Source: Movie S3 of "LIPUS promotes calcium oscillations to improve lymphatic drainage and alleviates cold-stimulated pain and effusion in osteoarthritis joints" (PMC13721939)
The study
The authors use a mouse model of osteoarthritis and cultured cells to test how cold and low-intensity pulsed ultrasound (LIPUS) affect fluid drainage from the knee by lymphatic vessels, and calcium signalling in lymphatic endothelial cells.

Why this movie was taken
It is one of a set comparing 37 °C, 33 °C, and 33 °C with LIPUS; this one is 33 °C with LIPUS. The cells are SVEC4-10, a mouse lymphatic endothelial line, loaded with Fluo-4 AM (green, brighter when intracellular calcium rises). 33 °C stands for the temperature inside a mouse knee in 4 °C surroundings. LIPUS (1.5 MHz, 30 mW/cm2, 20% duty cycle) is applied directly to the cells under an inverted fluorescence microscope. Single panel; the printed clock runs from 00:00 to about 19:52 (read as min:s). The two white circles are not explained. When LIPUS is switched on, the frame interval and the scale are not stated.

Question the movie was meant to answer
How does calcium signal behave over time in individual cells at 33 °C with LIPUS, and in which cells?

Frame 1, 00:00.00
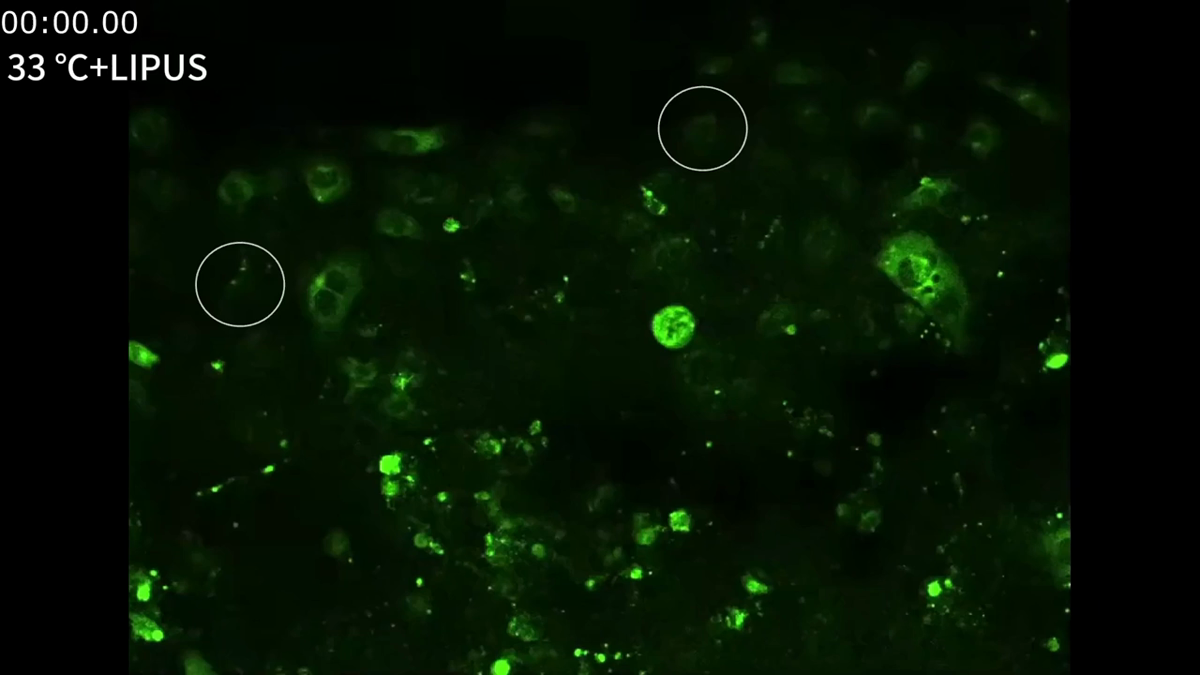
These SVEC4-10 lymphatic endothelial cells hold most of their cytosolic calcium very low, by pumping it out across the plasma membrane and into the endoplasmic reticulum. In endothelia generally, a stimulus raises it by opening plasma-membrane channels, including mechanosensitive ones, or by IP3-driven release from the reticulum; pumps then restore rest, giving single transients or repeated spikes. Calcium in turn regulates nitric oxide production, junctions and cytoskeletal tension, all relevant to lymphatic drainage. Cooling to 33 °C should slow channels and pumps alike, and the experiment asks whether ultrasound, a mechanical stimulus, can still evoke calcium signals in cooled cells.

At the start, most spread cells appear to be at rest: their Fluo-4 signal is faint, often just a dim cytoplasmic ring around a darker nucleus, and both circled areas are nearly dark. A few are brighter, notably one large spread cell with dark, vacuole-like spaces and one rounded cell filled with mottled signal. The small, intensely bright bodies and puncta are probably dying cells, debris or dye trapped in organelles, rather than signalling cells. Because Fluo-4 is non-ratiometric, brightness also depends on dye loading and cell thickness, so one frame cannot establish calcium differences between cells; changes within each cell will be the evidence.

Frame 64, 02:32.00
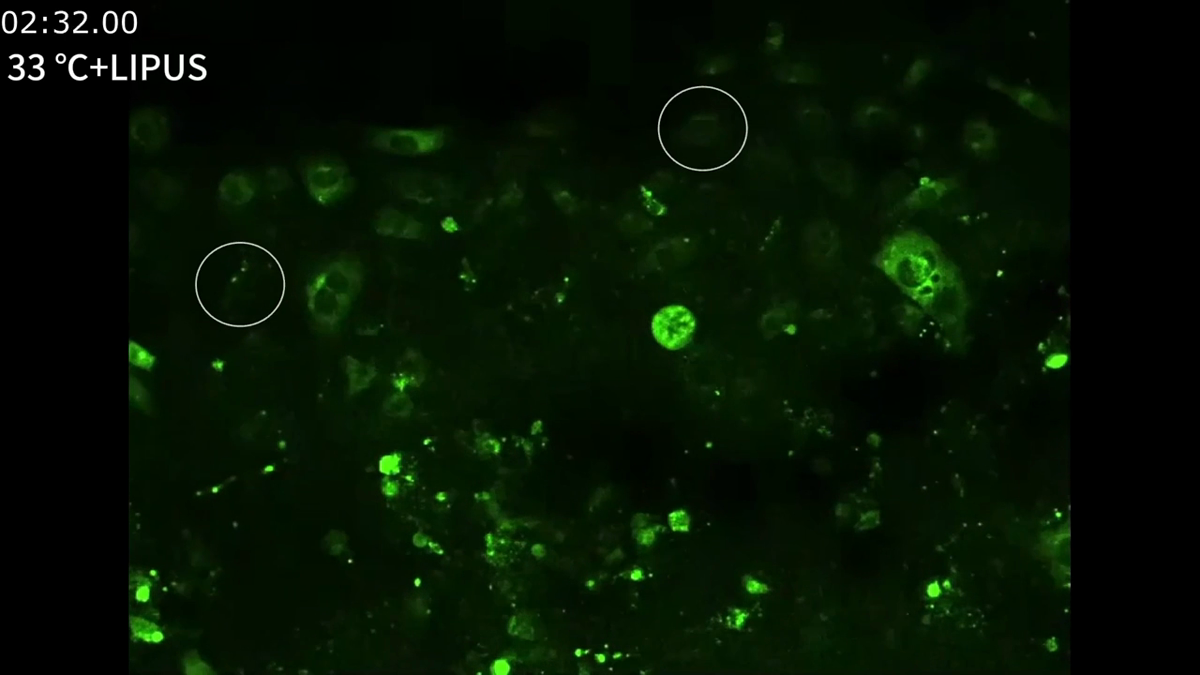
Most of these cooled cells keep their calcium near rest for the first two and a half minutes. The dim cytoplasmic rings and the large vacuolated cell hold nearly steady, and both circled areas stay almost dark, so there is no synchronised rise across the layer. With the LIPUS switch-on time unknown, this quiet could be a pre-stimulus baseline or a lack of early response.

One cell is an exception. At the left edge, just below a brighter neighbour, a spread cell is faint at 00:00 and brightens steadily from the start, until its signal above the local background has more than doubled by about 02:00 to 02:30. The brightening follows the cell's own outline while the empty area beside it does not change, which fits a slow calcium rise confined to one cell, with entry or release running ahead of the pumps. The cell is cut by the edge of the field, so thickening or movement into view could contribute.

The mottled rounded cell and the bright bodies barely change, which supports reading the bodies as fixed dye accumulations or damaged cells rather than active signallers.

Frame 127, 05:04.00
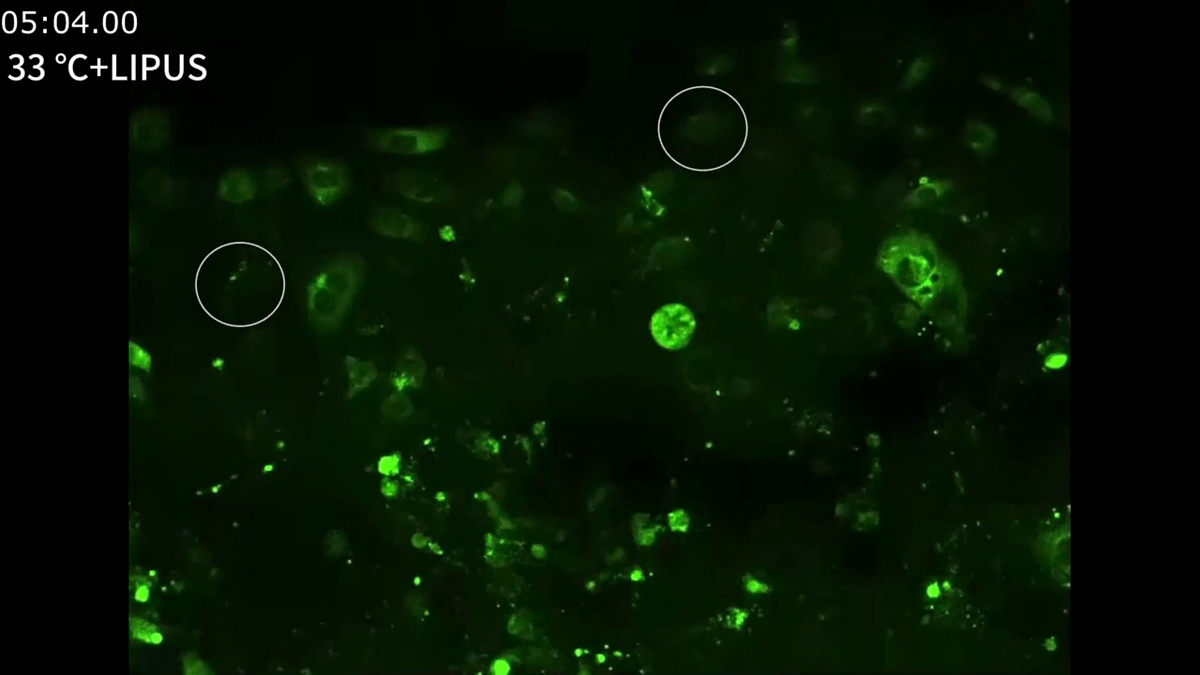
Two of the cooled endothelial cells probably begin to raise their calcium late in this interval, while most of the layer stays at rest. In the round cell just above the left circle, the bright ring around a dark nucleus is replaced by a more even glow by about 05:04, as if calcium were starting to rise in the nucleus as well as the cytoplasm. A dim cell beside the beaded bright body just below the upper circle also starts to brighten, at about 04:30. Both changes are still small at 05:04, so thickness or focus could account for them. No wave crosses the layer, and both circled cells stay faint.

The left-edge cell stops brightening and holds its raised signal, which looks like a plateau in which continued entry is balanced by pumping rather than a brief spike.

The large vacuolated cell keeps its outline, its dark compartments and its overall Fluo-4 signal, and the oval cell near the left circle keeps its length and width. Their cytosolic calcium and shape are therefore steady while single cells elsewhere begin to change, which points to cell-specific events rather than a field-wide shift in focus or dye.

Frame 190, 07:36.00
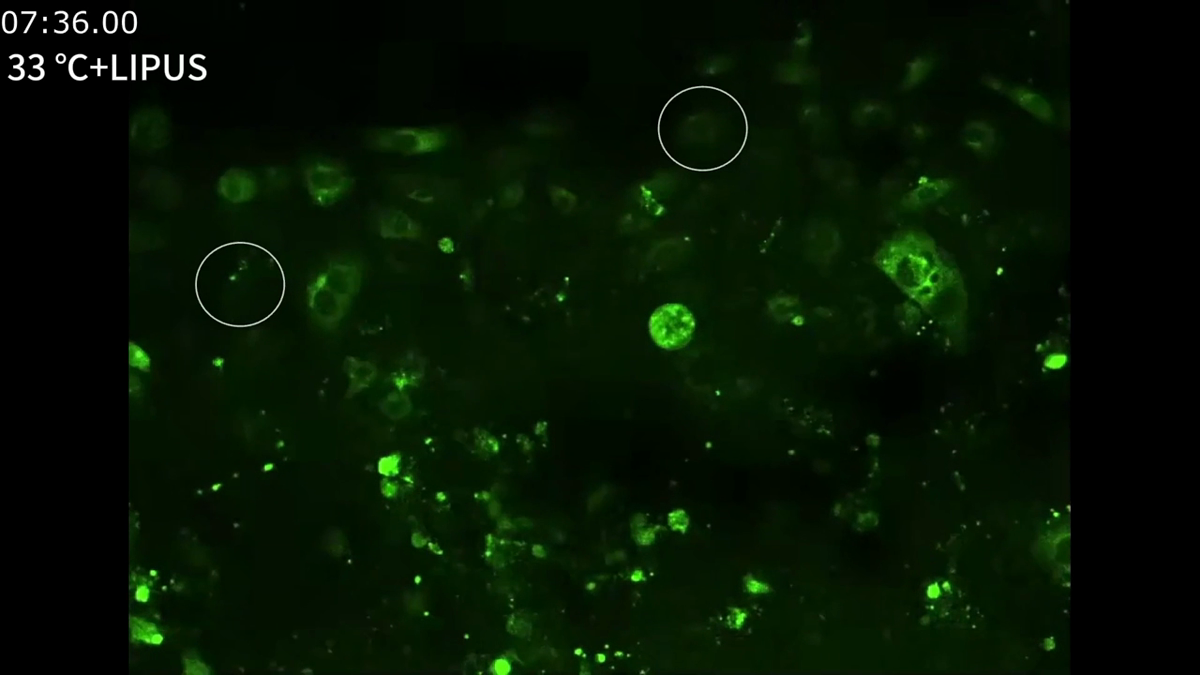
Three cooled endothelial cells now probably raise their calcium, each on its own schedule. The dim cell beside the beaded bright body just below the upper circle lights up across its whole body by 05:20, roughly doubling its signal above background, holds until about 06:30 and then falls part of the way back. The round cell above the left circle climbs more slowly, until by 07:36 its nucleus is as bright as its cytoplasm. The spindle-shaped cell near the upper-right edge starts to fill in the same way. Calcium passes readily through nuclear pores, so a filled nucleus fits a whole-cell rise better than a change in the cell's edge. Most neighbours hold steady and both circled cells stay faint, so no wave links these cells.

Such slow rises, lasting minutes, are within the range of lymphatic endothelium: in human lymphatic endothelial cells a step in shear stress raises calcium to a peak within minutes, using both store release and entry, before it gradually declines (PMC4385995). Whether ultrasound is the trigger here cannot be told without its switch-on time.

The left-edge cell holds its signal to about 06:00 and then dims while its lower end draws back toward the field edge, so clearance of calcium and withdrawal from view cannot be separated. The large vacuolated cell and the oval cell keep their shapes.

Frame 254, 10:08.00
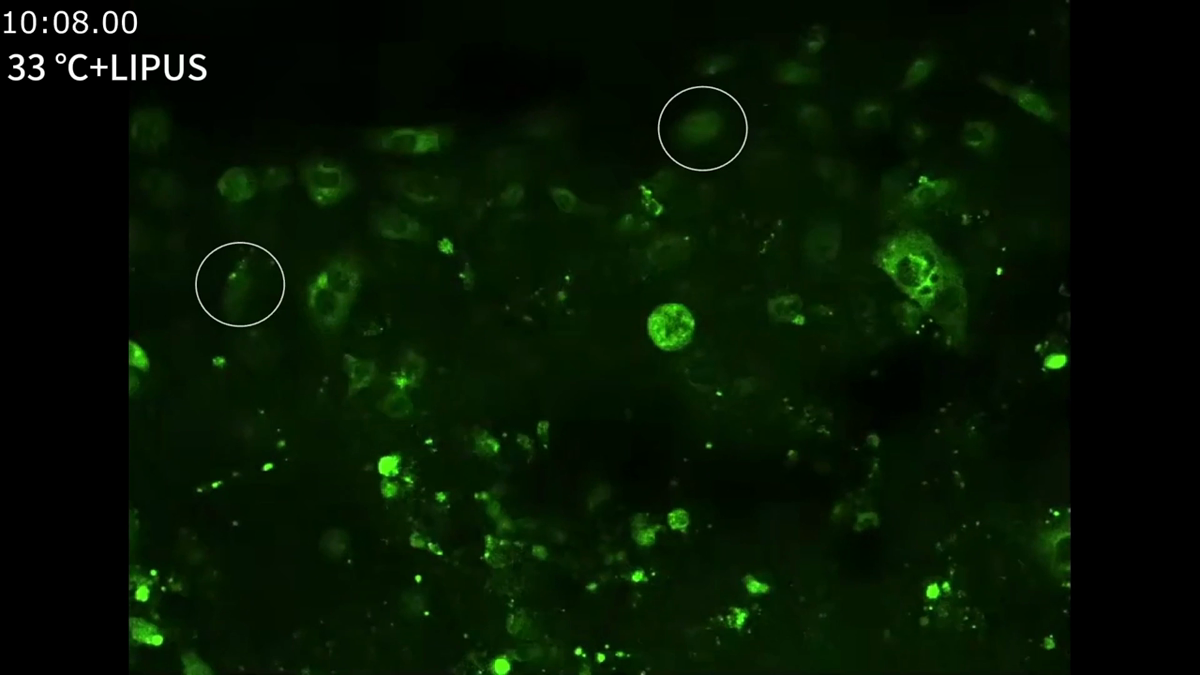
Both circled endothelial cells now probably raise their calcium, joining cells that were already active. The upper cell stays a barely visible ring until about 08:08, brightens clearly by 08:32, brightens again by 09:12 and holds that level at 10:08, with its signal above background about two and a half times the earlier value. The left cell follows more weakly, a faint elongated body appearing by 09:12 beside its puncta. Dim areas of this compressed file refresh only every 20 to 60 seconds, so each rise could have been faster than it looks.

The plateau of about a minute suggests continued calcium supply outpacing the pumps. Entry through mechanosensitive or store-operated channels and release from the reticulum could both feed it, and the movie cannot separate them. The upper cell brightens across its centre, which could mean calcium has also risen in the nucleus. A focus change remains possible, but nearby cells stay steady.

The spindle cell near the upper-right edge reaches its brightest, with its nucleus filled, at about 08:50. The round cell above the left circle remains high but begins to decline, and the cell beside the beaded body fades further. The scattered onsets and quiet cells between argue against a travelling wave or a uniform response. Without the switch-on time, LIPUS cannot be named as the trigger.

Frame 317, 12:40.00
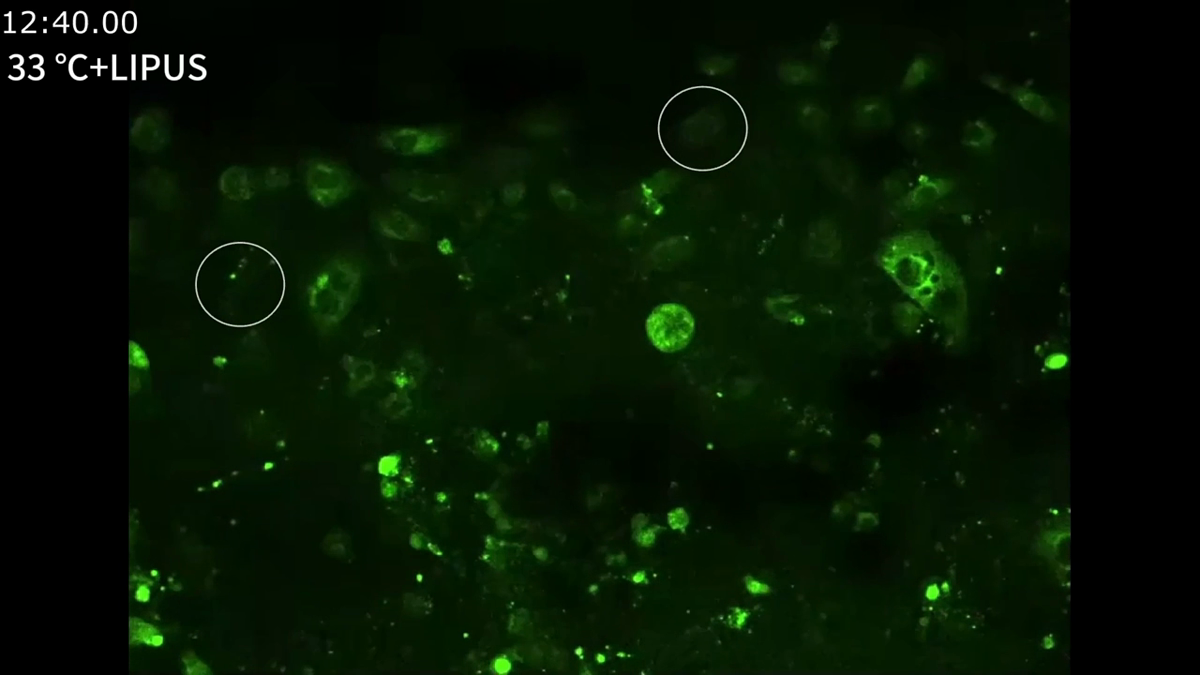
Both circled endothelial cells now bring their calcium back down, so the rises seen earlier look like single transients. In the upper cell, Fluo-4 signal fades stepwise after about 10:16, is clearly weaker by 10:40, and by 12:40 leaves only a dim outline like the one before the rise. The left cell's fainter body fades over the same period, leaving its puncta.

The upper cell rose in about a minute but takes over two minutes to recover. Calcium entry or release has probably tapered off while plasma-membrane and reticulum pumps clear the excess. Cooling may slow those pumps, but this movie alone cannot show that. Recovery to the earlier state argues against dye leakage or lethal calcium overload, and neighbours of similar brightness hold fairly steady, making bleaching or a general focus drift less likely.

Two other cells recover as well. The round cell above the left circle loses its nuclear signal and shows a ring again by about 12:20, and the spindle cell's nucleus darkens to near its earlier level by about 12:00. Meanwhile the cell beside the beaded bright body fires a second time, brightening from 11:52 and strongly by 12:40, about seven minutes after its first rise. A cell that can repeat has refilled its stores or reopened its entry route at 33 °C. Most other cells stay quiet, so activity remains sparse and cell-specific.

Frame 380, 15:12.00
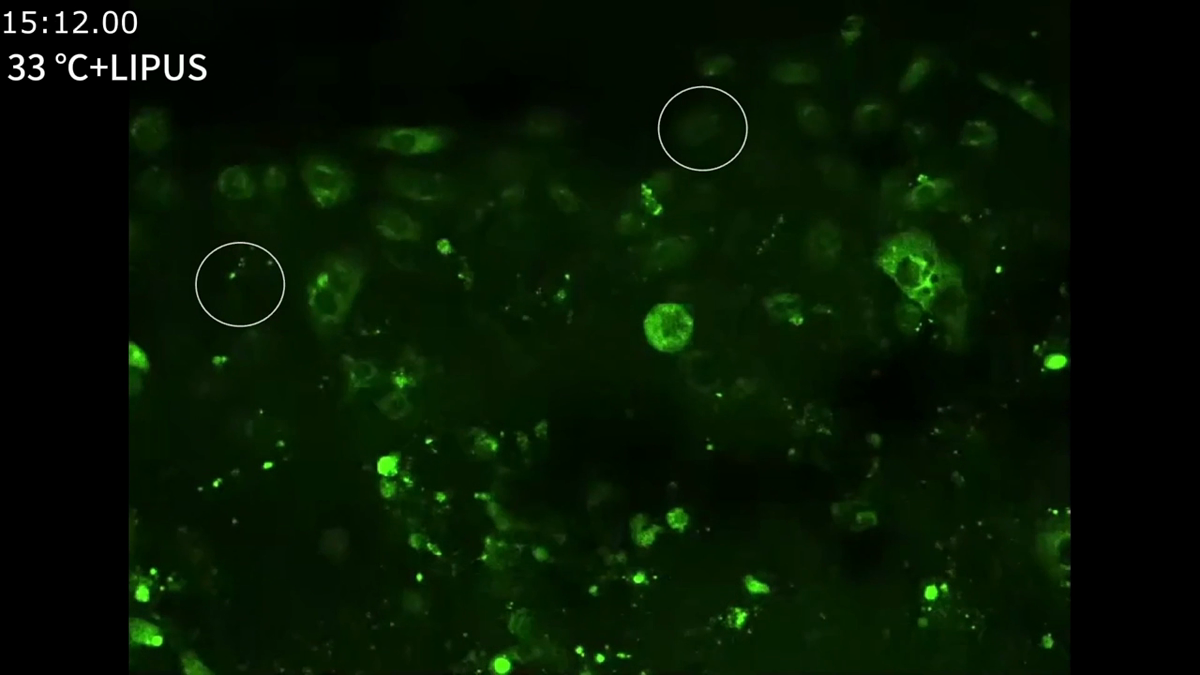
The cell beside the beaded bright body just below the upper circle completes a second calcium transient, the only clear repeat so far. Its Fluo-4 signal peaks between about 13:04 and 13:44, somewhat higher than in its first rise, then falls most of the way back by 15:12. The two peaks are about seven to eight minutes apart, so this cell could be oscillating very slowly, or answering two separate triggers; two events cannot decide.

Both circled cells stay at rest after their single rise. The upper one remains a barely visible outline and the left one shows only its puncta, with no rebound through 15:12. The round cell above the left circle and the spindle cell also stay near their recovered levels. In these cells entry and release are again balanced by pumping. Refractory channels, the end of a stimulus or a long interval between spikes are all possible.

The large vacuolated cell keeps its margin, its dark compartments and its signal, and the spindle cell keeps its elongated shape, so shape change does not explain these calcium differences between cells.

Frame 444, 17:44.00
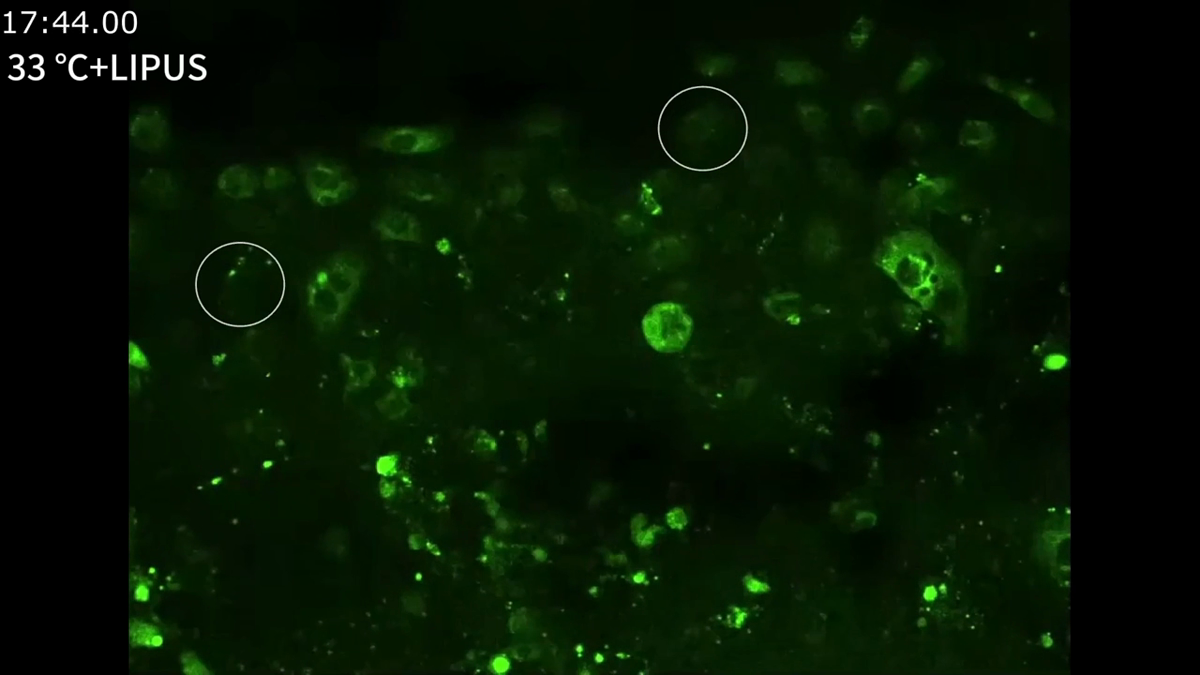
The cooled endothelial cells are now calcium-quiet, and neither circled cell fires again. From 15:12 to 17:44 the upper cell stays a barely visible outline and the left one shows only its puncta. The cell beside the beaded bright body settles near its resting level after its second rise, and no new clear rise and recovery appears elsewhere. The circled cells have now been silent for about five minutes, which weakens the case for rapid, regular oscillation in them. Refilled stores with no new trigger, or desensitised channels, could both explain it, and these frames cannot separate them.

The mottled round cell is changing slowly in another way. It has widened steadily since the start, by about 15% in diameter, while its average signal has dropped by about a quarter. Its total signal has fallen only about a tenth, so the dimming is mostly dye spread over a larger area rather than a fall in calcium. A large darker zone opens in its interior and blunt bulges appear on its margin, which fits swelling or flattening of a stressed cell, although its viability is unclear.

The large vacuolated cell keeps its outline and dark compartments, and the oval cell near the left circle keeps its two dark compartments, with no whole-cell Fluo-4 flash in either.

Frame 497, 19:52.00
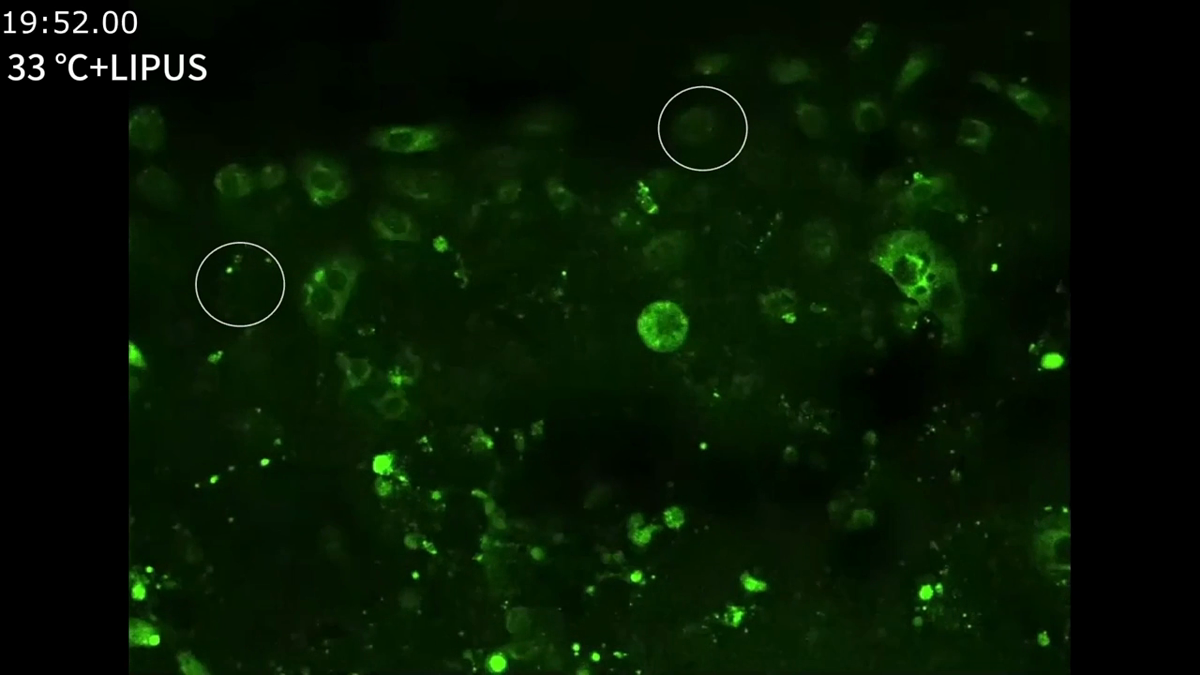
The cooled endothelial cells end the recording calcium-quiet. The upper circled cell stays a faint outline, with any late brightening too slight to call a second rise, and the left one shows only its puncta. The brightest of these puncta has become brighter since the start and has crept a short way along the cell, so it is probably a dye-filled vesicle or attached debris rather than a calcium signal. Neither circled cell has clearly fired again in the seven minutes since recovery, which fits single transients, though a longer repeat interval remains possible.

The large vacuolated cell keeps its form and its signal; the whole field jumps slightly in the last frame, which should not be read as cell movement. The mottled round cell remains wide and dim with a large darker zone inside.

Over the whole movie, slow rises and recoveries appear in a handful of cells at different times: the two circled cells, the round cell above the left circle, the spindle cell near the upper-right edge, and the cell beside the beaded body, which fires twice. The left-edge cell is a further candidate. That shows 33 °C cells can still raise and clear calcium, and at least one can do so again; attributing this to LIPUS requires its switch-on time and a matched control without ultrasound.

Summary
Lymphatic endothelial cells keep cytosolic calcium low by pumping it out of the cell and into the endoplasmic reticulum; channel opening or store release raises it, and pumps restore rest. Here, most cooled cells stayed quiet, but a few showed slow rises lasting minutes, at different times. A left-edge cell brightened from 00:00 to about 02:30, held, then dimmed while also withdrawing from view, so it is ambiguous. A dim cell beside the beaded bright body rose between about 04:30 and 05:20, faded after 06:30, and rose again from 11:52, peaking at 13:04 to 13:44. The round cell above the left circle climbed from about 05:00, filled its nucleus by 07:36 and had recovered by about 12:20; the spindle cell near the upper-right edge followed a similar course, peaking at about 08:50. The upper circled cell rose between about 08:08 and 09:12 and recovered by 12:40; the left circled cell rose more weakly by 09:12 and faded over the same period. No wave crossed the layer. These courses probably reflect sustained entry or release followed by pumping, but the movie cannot identify the channel. The large vacuolated cell kept its shape and signal throughout.

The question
The movie answers this partly. At 33 °C with LIPUS, calcium rose slowly, usually once, in a small, scattered minority of cells, including the two circled ones; one uncircled cell rose twice. The 05:04, 10:08 and 15:12 frames show the circled cells low, raised and recovered. Most other cells varied little, although brief spikes could be missed, because images are 8 seconds apart by the printed clock and the compressed file refreshes dim areas only every 20 to 60 seconds. In the companion 33 °C movie, the two circled cells show no rise and recovery, only a slow decline. At 37 °C, one circled cell brightens briefly three times within the first five minutes. The contrast is consistent with LIPUS restoring some activity, but the circles were chosen by the authors, the fields differ in brightness and cell shape, and each condition is one movie. Without the switch-on time and a count of responders in every cell, the rises cannot be attributed to ultrasound.

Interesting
The two circled cells rose within about a minute of each other and faded together although they are far apart and quiet cells lie between them. They could share an external trigger or coincide by chance; confidence in a shared trigger is low, since other responders kept different times. Timed LIPUS pulses, sham runs and gap-junction or ATP-receptor blockers would test this.

The mottled round cell widens by about 15% between 00:00 and the end while its average signal drops by about a quarter and its total changes little. It could be swelling through failing volume control, or flattening. I am confident of the widening, unsure of its cause. Propidium iodide, annexin V and z-stacks would separate these.

A small cell near the upper edge moves steadily toward the right-hand cells, covering about five of its own widths and slowing near the end, while its neighbours barely move. It could be crawling or loosely attached and drifting; I am fairly confident it is one cell. Membrane labelling, faster imaging and actin inhibition, with and without LIPUS, would show whether it migrates actively and whether ultrasound matters.

